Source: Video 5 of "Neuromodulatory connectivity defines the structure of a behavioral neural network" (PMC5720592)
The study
The authors genetically target fly neurons that carry receptors for hormones involved in pupal ecdysis (ETH, Bursicon, CCAP), then silence, activate or image them to ask what they do in this behaviour.

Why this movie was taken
It shows neurons expressing Rk, the Bursicon receptor, in the ventral nerve cord (labelled "VNC-RK neurons"). The nervous system was excised from a pupa about 2 h before ecdysis, placed dorsal side up in culture medium and treated with the peptide ETH1 (600 nM). Rk-Gal4 drives the calcium sensor GCaMP6s (brighter when calcium rises), shown in false colour; no colour key is given, but blue is background and yellow, red and magenta are presumably brightest. Single-plane confocal imaging with the widest pinhole (optical section about 150 µm), about 1 frame per second, played at 50X. "Phase 2" is the authors' name for one part of the recording after ETH1. The red arrows are not explained. One panel; no clock or scale bar; orientation not stated.

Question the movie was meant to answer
How is calcium activity in these neurons distributed in space and time during this part of the recording?

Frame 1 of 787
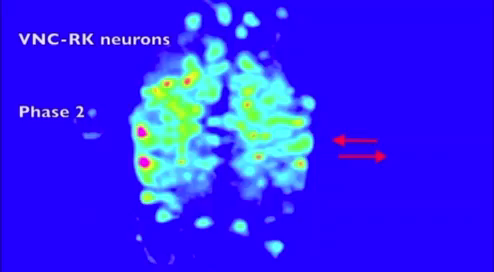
The ventral nerve cord is the fly's counterpart of a spinal cord: paired half-ganglia joined across the midline, whose interneurons and motor neurons generate body movements. At pupal ecdysis, Inka cells normally release ETH, which acts on receptor-bearing neurons, including CCAP neurons that secrete Bursicon and CCAP. Bursicon then acts through Rk, a G-protein-coupled receptor, on the neurons imaged here. In intact pupae, the ecdysis programme includes abdominal swings that alternate between left and right. Here added ETH1 replaces the natural hormone, and with the body removed, any rhythm must arise without muscle movement or sensory feedback. GCaMP6s reports calcium, an indirect and slow readout of firing.

At this moment the Rk population has signal in both halves of the cord, separated by a dim midline with a few bridges, but the halves are unequal. One half is brighter overall and holds two intense foci at its lateral edge; the other has mostly moderate signal with small hot spots. These foci could be cell bodies or dense neurites, since the thick optical section merges depths. The imbalance may be a one-sided burst, but uneven expression or tilt could also produce it. The opposed arrows perhaps mark side-to-side alternation; only a later reversal would support that.

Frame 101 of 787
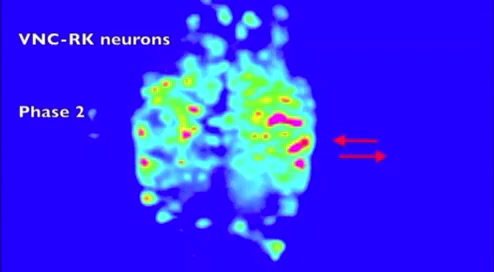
The Rk neurons are alternating between the two sides of the cord. The half that was quieter at the start now dominates, with elongated lateral elements at peak calcium, while the first half has dimmed broadly. Dominance swaps back and forth several times over this interval, and the same elements light up each time, so a fixed set of neurons is being recruited repeatedly. This makes uneven expression or tilt unlikely as the main cause of the opening imbalance, although the first half's lateral foci never go dark and may have a high baseline.

The split is not absolute: two medial foci in the first half peak together with the opposite side. They could belong to neurons crossing the midline or to a separate group active in the opposite phase.

With no muscles attached, the rhythm must come from within the excised nervous system, probably through mutual inhibition between the two sides. It resembles the left-right abdominal swings, but no movement is recorded here.

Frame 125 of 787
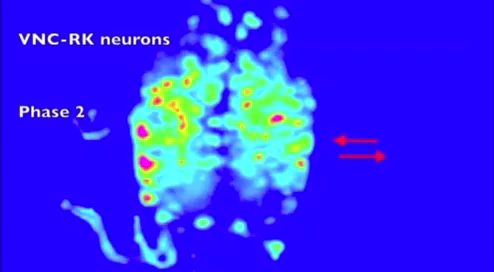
The Rk population hands activity from one side of the cord to the other again. The dominant half's lateral elements lose calcium gradually until both halves are fairly quiet, and then the first half rises quickly, with its lateral foci near peak and a curved medial band active. Diffuse posterior signal swaps sides as well. The lull fits release from inhibition or post-burst fatigue; GCaMP's slow decay prevents separating these.

The first half's two medial foci faded with the opposite side and did not join their own side's burst. Now small medial foci in the other half brighten along with this new burst. This mirror arrangement suggests that each burst recruits a contralateral component, through crossing neurites or an antiphase group.

Strands outside the cord, beside the rising half, also brighten. They could be peripheral nerves carrying efferent axons, or attached tissue; fading with this side's next quiet phase would support a link to its burst.

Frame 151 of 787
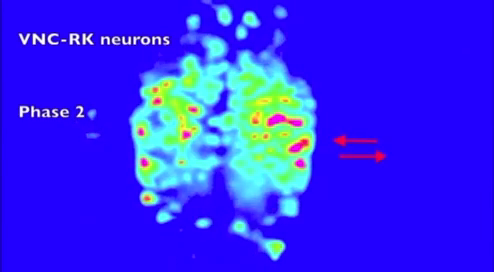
The Rk neurons complete another handover. The first half's burst fades until both halves are fairly quiet, and then the opposite half fires abruptly, its elongated lateral elements returning to peak calcium while diffuse posterior signal shifts to that side. Because calcium falls before the other side visibly rises, the burst probably ends through its own fatigue or through inhibition from cells not seen here. Release from inhibition could then trigger the next burst, although GCaMP's slow signal may hide early firing.

The crossed component repeats. The small medial foci that accompanied the first half's burst fade with it, and the first half's own two medial foci reappear with the new opposite burst. This strengthens the case for fixed contralateral partners, but still cannot separate crossing neurites from antiphase cells.

The outlying strands beside the first half fade as its burst wanes and stay dark, as predicted if they are nerves carrying that side's output. Its lateral foci shrink but persist, consistent with a high baseline.

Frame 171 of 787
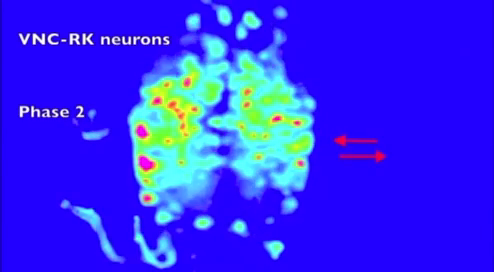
The Rk neurons swing back to the first half, completing another left-right cycle with the same elements. The opposite half's burst winds down in stages: its diffuse posterior signal and outermost lateral element lose calcium well before the more medial elongated element, which is still near peak as the first half begins to rise. The lull is therefore only partial. Some cells may fire longer, or clear calcium more slowly, so full silence on one side is probably not required to start the other.

The rise is fast. The first half's lateral foci brighten early, and its curved medial band builds up over the next few frames. The opposite half's paired medial foci appear only after this rise is visible, so the crossed component more likely follows the burst than triggers it.

The outlying strands relight with this burst, while a strand behind the opposite half fades. This reciprocal pattern strengthens the idea that they are nerves carrying each side's output, though their identity remains unproven.

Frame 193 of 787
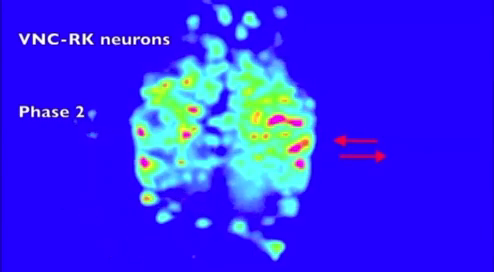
The Rk neurons hand activity back to the opposite half, about 43 movie frames after its previous burst began, so the rhythm is fairly regular. The first half's burst winds down gradually. Its curved medial band loses calcium over several frames, and the other half's paired medial foci fade with it, leaving both sides fairly quiet. The opposite half's lateral elements then switch on together within a few frames and keep climbing, and diffuse posterior signal shifts to that side. The lull is more complete than at the last handover, so the overlap between sides probably varies from cycle to cycle.

The first half's two medial foci do not start as a pair. The more posterior one rises with the opposite half's lateral elements, and the anterior one becomes intense about 2 movie frames later. Part of the crossed component may therefore share the burst's drive or belong to crossing neurites, while part follows it; an inhibitory role remains untested.

The strands beside the first half fade with its burst, the outer one first, while the strand behind the opposite half relights. This is again consistent with output nerves.

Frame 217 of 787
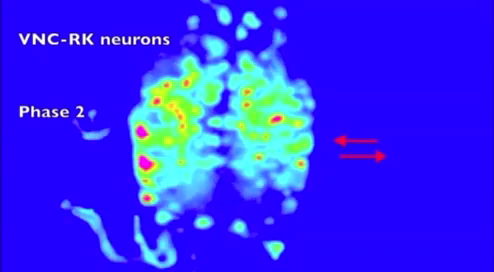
The Rk neurons return activity to the first half, about 47 movie frames after its previous burst began. The opposite half's burst decays first, its outermost lateral element and diffuse posterior signal falling before the medial elongated element, and the first half's two medial foci fade with it. After a fairly quiet lull, the first half's lateral foci and curved medial band rise together within a few frames, and the outlying strands light up almost at once, as expected if they are that side's nerves.

The opposite half's paired medial foci again appear only after this rise is under way, so at least on this side the crossed component seems to lag. Its medial elongated element, having dimmed through the lull, brightens again with the first half's burst. Some of its cells or neurites may therefore receive drive in both phases. That offers an alternative to my frame 171 reading that this element simply fires longer or clears calcium slowly, although overlapping structures at different depths could also explain it.

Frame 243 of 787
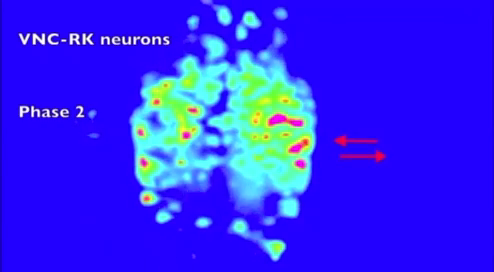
The Rk neurons return activity to the opposite half, about 48 movie frames after its last burst began. As the first half's burst wanes, its posterior outlying strands go dark while its lateral foci and curved band are still bright. If the strands are nerves, output may stop before calcium clears centrally, although thin axons could also simply drop below the display threshold sooner.

The opposite half's medial elongated element fades with the first half's burst, along with its paired medial foci. It then brightens alone during the lull, a few movie frames before its lateral neighbours surge. This separate fall and rise supports drive in both phases over slow calcium clearance. It may mark early-recruited cells, but one early rise does not show that they start the burst.

The first half's two medial foci are absent during that early rise, then intense once the full burst is visible, the posterior one first. Here the crossed component joins the main recruitment rather than preceding it. The strand behind the opposite half relights too.

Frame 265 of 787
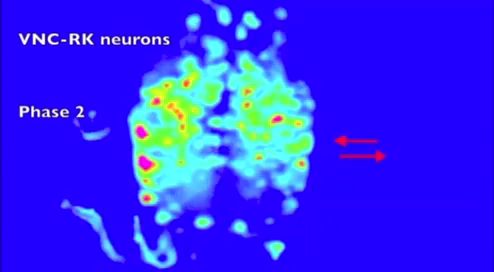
The Rk neurons swing back to the first half, about 47 movie frames after its last burst began. The opposite half winds down first, its outermost lateral element falling furthest, and the first half's two medial foci fade in parallel. The first half's lateral foci then surge within a few frames, while its curved medial band keeps building afterwards.

One posterior outlying strand beside the first half is already faintly visible before its lateral foci surge, but the anterior strand strengthens about 2 movie frames after them. At the last handover I suggested that a display threshold might explain the strands' early loss, but that alone would not make any of them appear early. If they are nerves, a staggered output that starts posteriorly would fit, though differences in brightness and focus between strands could also contribute.

The opposite half's paired medial foci again strengthen after the rise, whereas a more posterior focus that may belong to the same crossed component appears slightly before them. Its medial elongated element holds and then shrinks without clearly rebrightening, so this cycle adds no strong support for drive in both phases.

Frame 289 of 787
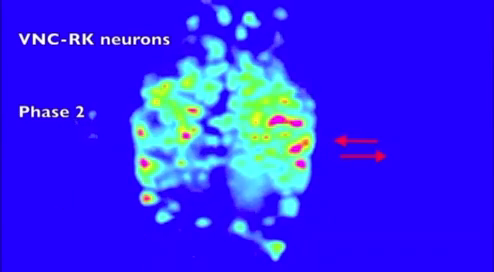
The Rk neurons return activity to the opposite half, and this time the order of recruitment is clearer. As the first half's burst wanes, its outlying strands dim first, while its lateral foci stay near peak. Its curved band and the opposite half's paired medial foci then fade. After the lull, the opposite half's lateral elements surge together within a few frames, and the strand behind them relights alongside, as expected for an output nerve.

The first half's two medial foci are still absent as this surge begins. The posterior one follows almost immediately and the anterior one about 3 movie frames after the lateral elements. The same posterior-then-anterior order appeared at the last two opposite-half bursts. A posterior focus that nearly keeps time with the burst could be crossing neurites or cells sharing its drive, whereas the later anterior focus may be a separately recruited group, although slower calcium entry would also delay it.

The medial elongated element shows no clear solo rise here, so its early start at frame 243 may not be a fixed feature of the rhythm.

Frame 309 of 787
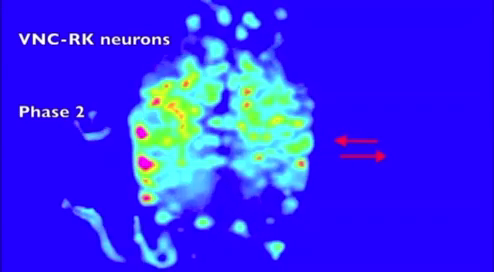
The Rk neurons pass activity back to the first half, again a little over 40 movie frames after its last burst, and this handover may begin at the posterior end. The first half's hindmost lateral focus, diffuse posterior signal and an outlying posterior strand brighten faintly while its more anterior foci are still little changed. The larger lateral foci then surge, and the curved band and the most anterior strand strengthen last. The crossed component follows a similar order, with the opposite half's posterior focus brightening before its paired medial foci.

In intact pupae, each abdominal swing includes a contraction wave that travels from back to front. A matching delay along the cord could produce this sequence, although one cycle at this sampling is only suggestive.

The opposite half's medial elongated element is still near peak as the new burst starts, so the lull is partial again. It then simply declines, which supports slow decay more than drive in both phases this time.

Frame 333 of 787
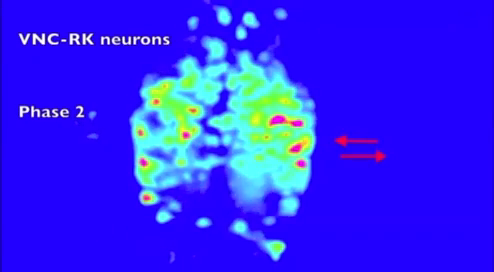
The Rk neurons return activity to the opposite half after roughly the same interval as before, but here the burst does not simply sweep from back to front. As the first half's burst wanes, its outlying strands collapse while its large lateral foci stay high, and the opposite half's medial foci fade, leaving a fairly complete lull. The opposite half's medial elongated element and its neighbour then fire first, alongside faint diffuse posterior signal and the strand behind. The more posterior lateral elements reach peak a few frames later.

The crossed component again lags and is itself staggered: the more posterior of the first half's two medial foci appears before the anterior one, which suggests sequentially recruited cells.

The first half's hindmost lateral focus dims through the lull, then rebrightens with this opposite-side burst. It may receive drive in both phases or overlap a crossed cell, so its early rise at frame 309 is weaker evidence for a posterior start than I suggested.

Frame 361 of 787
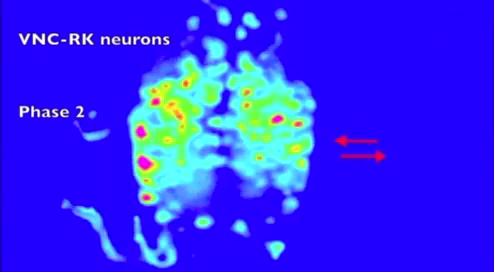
The Rk neurons hand activity back to the first half a little late, about 52 movie frames after its last burst began, and two elements again look driven in both phases. The opposite half's lateral elements lose calcium together with the first half's medial foci, leaving a lull. The opposite half's medial elongated element and its lateral neighbour dim with them, then rebrighten as the first half's diffuse posterior signal returns, before that half's lateral foci surge, and stay bright into the burst. Slow decay cannot explain this rise, so the element probably contains, or overlaps, cells recruited early in the other side's burst, though not visibly in every cycle. A partial restart of the opposite half would look similar. The first half's hindmost focus, which peaked briefly during the opposite burst, peaks again with its own side.

A posterior lead also reappears on this side: the posterior outlying strands light up before the anterior strand, as at frame 309. This fits a back-to-front motor sequence if the strands are nerves. The opposite half's paired medial foci follow the first half's lateral foci by about a movie frame, consistent with crossed activity that trails the burst slightly.

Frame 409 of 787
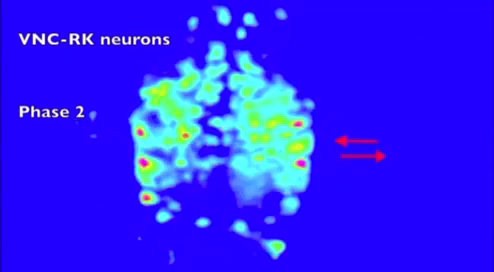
The Rk neurons break their alternation: the first half bursts twice before the opposite half completes a burst. After the first half's curved band and outlying strands dim, the opposite half shows only faint diffuse posterior signal, a bright medial elongated element and a weak neighbour. Its other lateral elements do not surge, and the first half's medial foci stay dark. The first half then fires again only about 27 movie frames after its last onset, relighting its strands and the opposite half's paired medial foci. Only after this extra burst fades does the opposite half begin to recruit, with its lateral edge, the neighbouring element, one crossed medial focus and the strand behind returning.

The opposite half probably approached threshold and failed, letting the first half restart. Each side may therefore hold its own burst generator, with alternation imposed by coupling that can slip. A full opposite burst is apparently not required, which weakens release from that burst as the sole trigger. The crossed foci and strands follow the actual bursts, not a fixed clock. The medial element stays modest here, so it does not reliably lead its own side.

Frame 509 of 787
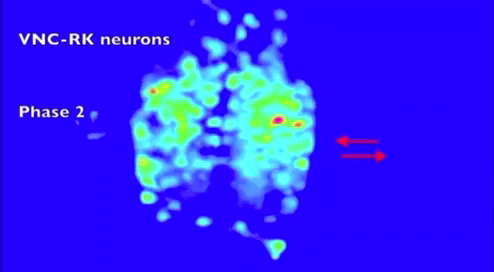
The Rk neurons complete one more left-right exchange, and then the first half misses a turn while the opposite half weakens. The opposite half's burst matures and recruits both of the first half's medial foci, which fade as the first half takes over with its lateral foci, curved band, outlying strands and crossed partners. For roughly 70 movie frames after that onset neither side produces a full burst.

The opposite half is not silent in this gap. About 46 movie frames after its last burst began, close to its usual period, it makes a weak partial burst: its lateral edge, outer elements, posterior haze, the strand behind it and the more posterior crossed focus brighten, while the anterior crossed focus stays dim. A fainter flicker of edge and haze follows, and the first half answers neither. The first half's hindmost focus stays bright through most of the gap.

The opposite half now starts again, nearly another period later, led by its medial elongated element while its crossed foci are still absent. Its timing therefore seems to persist while its amplitude fails, as if an oscillator kept running with too little drive to recruit the full population or trigger the other side. Falling excitation and added inhibition remain equally possible.

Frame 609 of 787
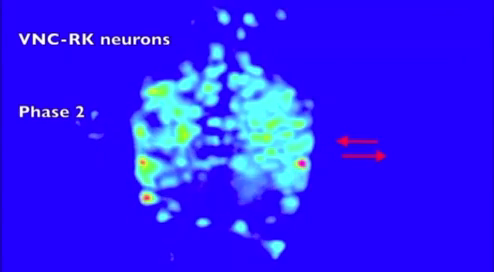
The Rk neurons slip again: a full opposite burst is followed by two first-half bursts in a row. The mixed activity at frame 509 was the start of a burst, because the opposite half next recruits its lateral elements together with both of the first half's medial foci. The first half takes over about 19 movie frames later with its lateral foci, curved band, outlying strands and crossed partners. It dims, then fires again about 24 movie frames after that onset, relighting the same strands and partners, although the opposite half shows no clear recruitment in between. Burst restart on one side therefore does not need a visible attempt by the other.

The opposite half then answers only partially, near frame 580: its lateral edge, outer elements, posterior haze and the more posterior crossed focus brighten, but its medial elongated element does not. Edge and haze flicker once more, and this weak event is what remains at frame 609. Together with the partial bursts before frame 509, this suggests that some opposite-half cells have a lower threshold and fire even when the whole burst fails. The first half's hindmost focus stays bright from its second burst through this quiet period, so low burst activity does not mean that all Rk neurons are silent.

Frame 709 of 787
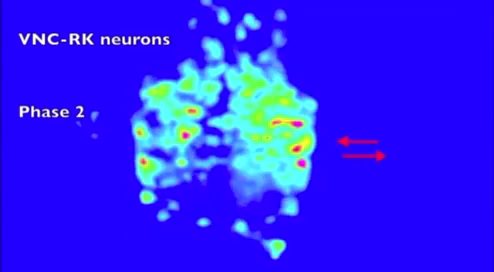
The Rk neurons restart full bursts on both sides after their pause, so their excitability had not run down for good. The opposite half's lateral-edge focus first fades. Its medial elongated element and neighbour then lead the recovery, with modest brightening of the first half's curved band, much as at frame 509. Within a few movie frames the opposite half's other lateral elements, its posterior haze and both crossed foci join in a full burst. After so long a quiet spell, an input reaching these cells first probably restarts the rhythm.

The first half takes over about 20 movie frames later, its lateral foci and a posterior strand rising while the opposite elements and crossed foci are still bright, so the sides overlap briefly. It bursts strongly with its crossed partners and strands, dims, and about 20 movie frames after its onset brightens again, relighting the strands more weakly. This resembles the earlier double bursts, in a weaker form. The opposite half then returns, about 59 movie frames after its last onset, and still holds activity now with both crossed foci intense and the strands dark.

The first half's hindmost focus brightens as its own side's burst starts, falls during that burst, and brightens again just before the opposite half's. It stays low through the opposite half's first burst after the pause.

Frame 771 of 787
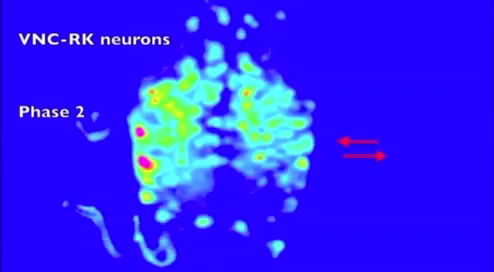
The Rk neurons have regained a regular rhythm: since the burst under way at frame 709, the first half, the opposite half and the first half again have each burst in turn. Same-side bursts are now about 40-42 movie frames apart, slightly shorter than the 43-52 before the pauses. Recovery of a similar period and recruitment pattern suggests that the circuit's drive or excitability lapsed temporarily, while its coupling stayed intact.

In both first-half bursts, posterior haze and a faint posterior strand precede its curved band and anterior strand, supporting that side's posterior lead. As the opposite half builds its burst, its lateral edge and outer elements lead, and the more posterior crossed focus again appears before the anterior one, as at frame 333.

The first half's hindmost focus brightens at the start of each side's burst and dims as that burst continues, whichever side it is. Because it also stayed bright through the quiet gaps, it may be active between bursts and turned down during them, rather than belonging to either side's burst; overlapping cells could also mix two signals.

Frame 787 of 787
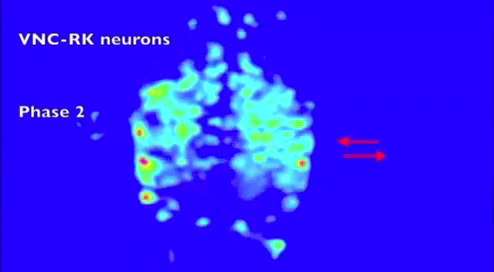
The Rk neurons begin one last handover, and the opposite half is only starting to recruit when the recording ends. The first half's outlying strands collapse within a few frames, while its curved band, posterior haze and crossed partners decay more gradually and its large lateral foci shrink but persist.

After a lull, the opposite half's posterior haze returns with its posterior lateral-edge focus and the strand behind it. Its more anterior lateral elements have not surged, and its medial elongated element stays modest. A posterior start is therefore shared by both sides, even though the bright elements within the opposite half do not always follow the same order. The first half's hindmost focus brightens in this handover too, as expected if it is active between bursts.

Overall, the excised cord sustains left-right alternation, with pauses and several slips in which the first half fires twice, without muscles or sensory feedback. That suits a central generator for the abdominal swings, but whether Rk neurons generate the rhythm or follow it cannot be told from calcium imaging alone.

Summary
Rk neurons carry the receptor for Bursicon, which is normally released downstream of ETH. In this excised, ETH1-treated nerve cord, their calcium alternates between left and right halves without muscles or sensory feedback, so the nervous system itself must pattern the rhythm. Mutual inhibition between two half-cord generators is a plausible but untested mechanism.

From frame 1 to about frame 361, the same lateral elements fire repeatedly, each side about every 46 movie frames (roughly 77–92 s if the video plays at 25–30 frames per second, which is not stated). Each full burst also recruits medial foci in the opposite half. The first half then fires twice in a row around frames 361 and 389, again around 533 and 559, and more weakly around 667 and 683. Between these, the opposite half makes only partial bursts near frames 469 and 585. Full bursts on both sides return from about frame 645 and alternate regularly, every 40–42 movie frames, to the end. Burst peaks fall gradually over the recording, which could reflect bleaching or weaker activity. At frame 787 the opposite half is just beginning to recruit.

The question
The movie answers the question well for left and right. The first half bursts around frames 125, 171, 217, 265, 309 and 361, and the opposite half around 101, 151, 193, 243, 289 and 333. The companion Phase 3 movie, in which the two halves mostly rise and fall together, shows that alternation is not an automatic result of this preparation or display.

Order along the cord is subtler. Taking the end with the haze and strands as posterior, posterior haze leads the main lateral elements by about 1 movie frame in most full bursts on both sides, and the first half's anterior strand always lights 1–5 frames after its lateral foci. In intact pupae, swings travel from back to front (PMC8331185), so this is the expected direction, but the lead is close to the sampling limit and the opposite half's bright elements vary in order (333 versus 787). Intact swings repeat about every 46 s, and motor neurons in another excised preparation about every 25 s (PMC8716061), so this rhythm may be slower. The thick optical section merges cells and neurites, and no movement or pre-ETH1 period is shown here, so cell identity, hormone dependence and motor role remain open.

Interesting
1. Medial foci fire with the opposite half's burst. The opposite half's pair lags by about 1–2 movie frames in every full burst; of the first half's two, the posterior one is nearly synchronous and the anterior one usually about 2 frames late. They could include crossing neurites and a later-recruited group. I am confident of the pairing but unsure of its cause. Sparse labelling with faster volumetric imaging would separate these, and silencing the cells would test whether they help end bursts or enforce alternation.

2. The slips are one-sided: it is the first half that fires twice and the opposite half that fails or fires partially, once near its usual time. Each half may hold its own oscillator, with slipping coupling and fluctuating drive. I am confident of the slips, less so of the mechanism. Cutting midline connections, or silencing one half optogenetically, would show whether each side oscillates alone.

3. The first half's hindmost focus usually brightens at the start of either side's burst, dims as that burst continues, and stays bright through much of the quiet gaps. It may be active between bursts and inhibited during them, or contain overlapping cells with different phases. I am fairly confident of the timing but not of the cause. Single-cell calcium or voltage imaging would resolve it, and brief activation at different phases would test whether it shifts the switch.

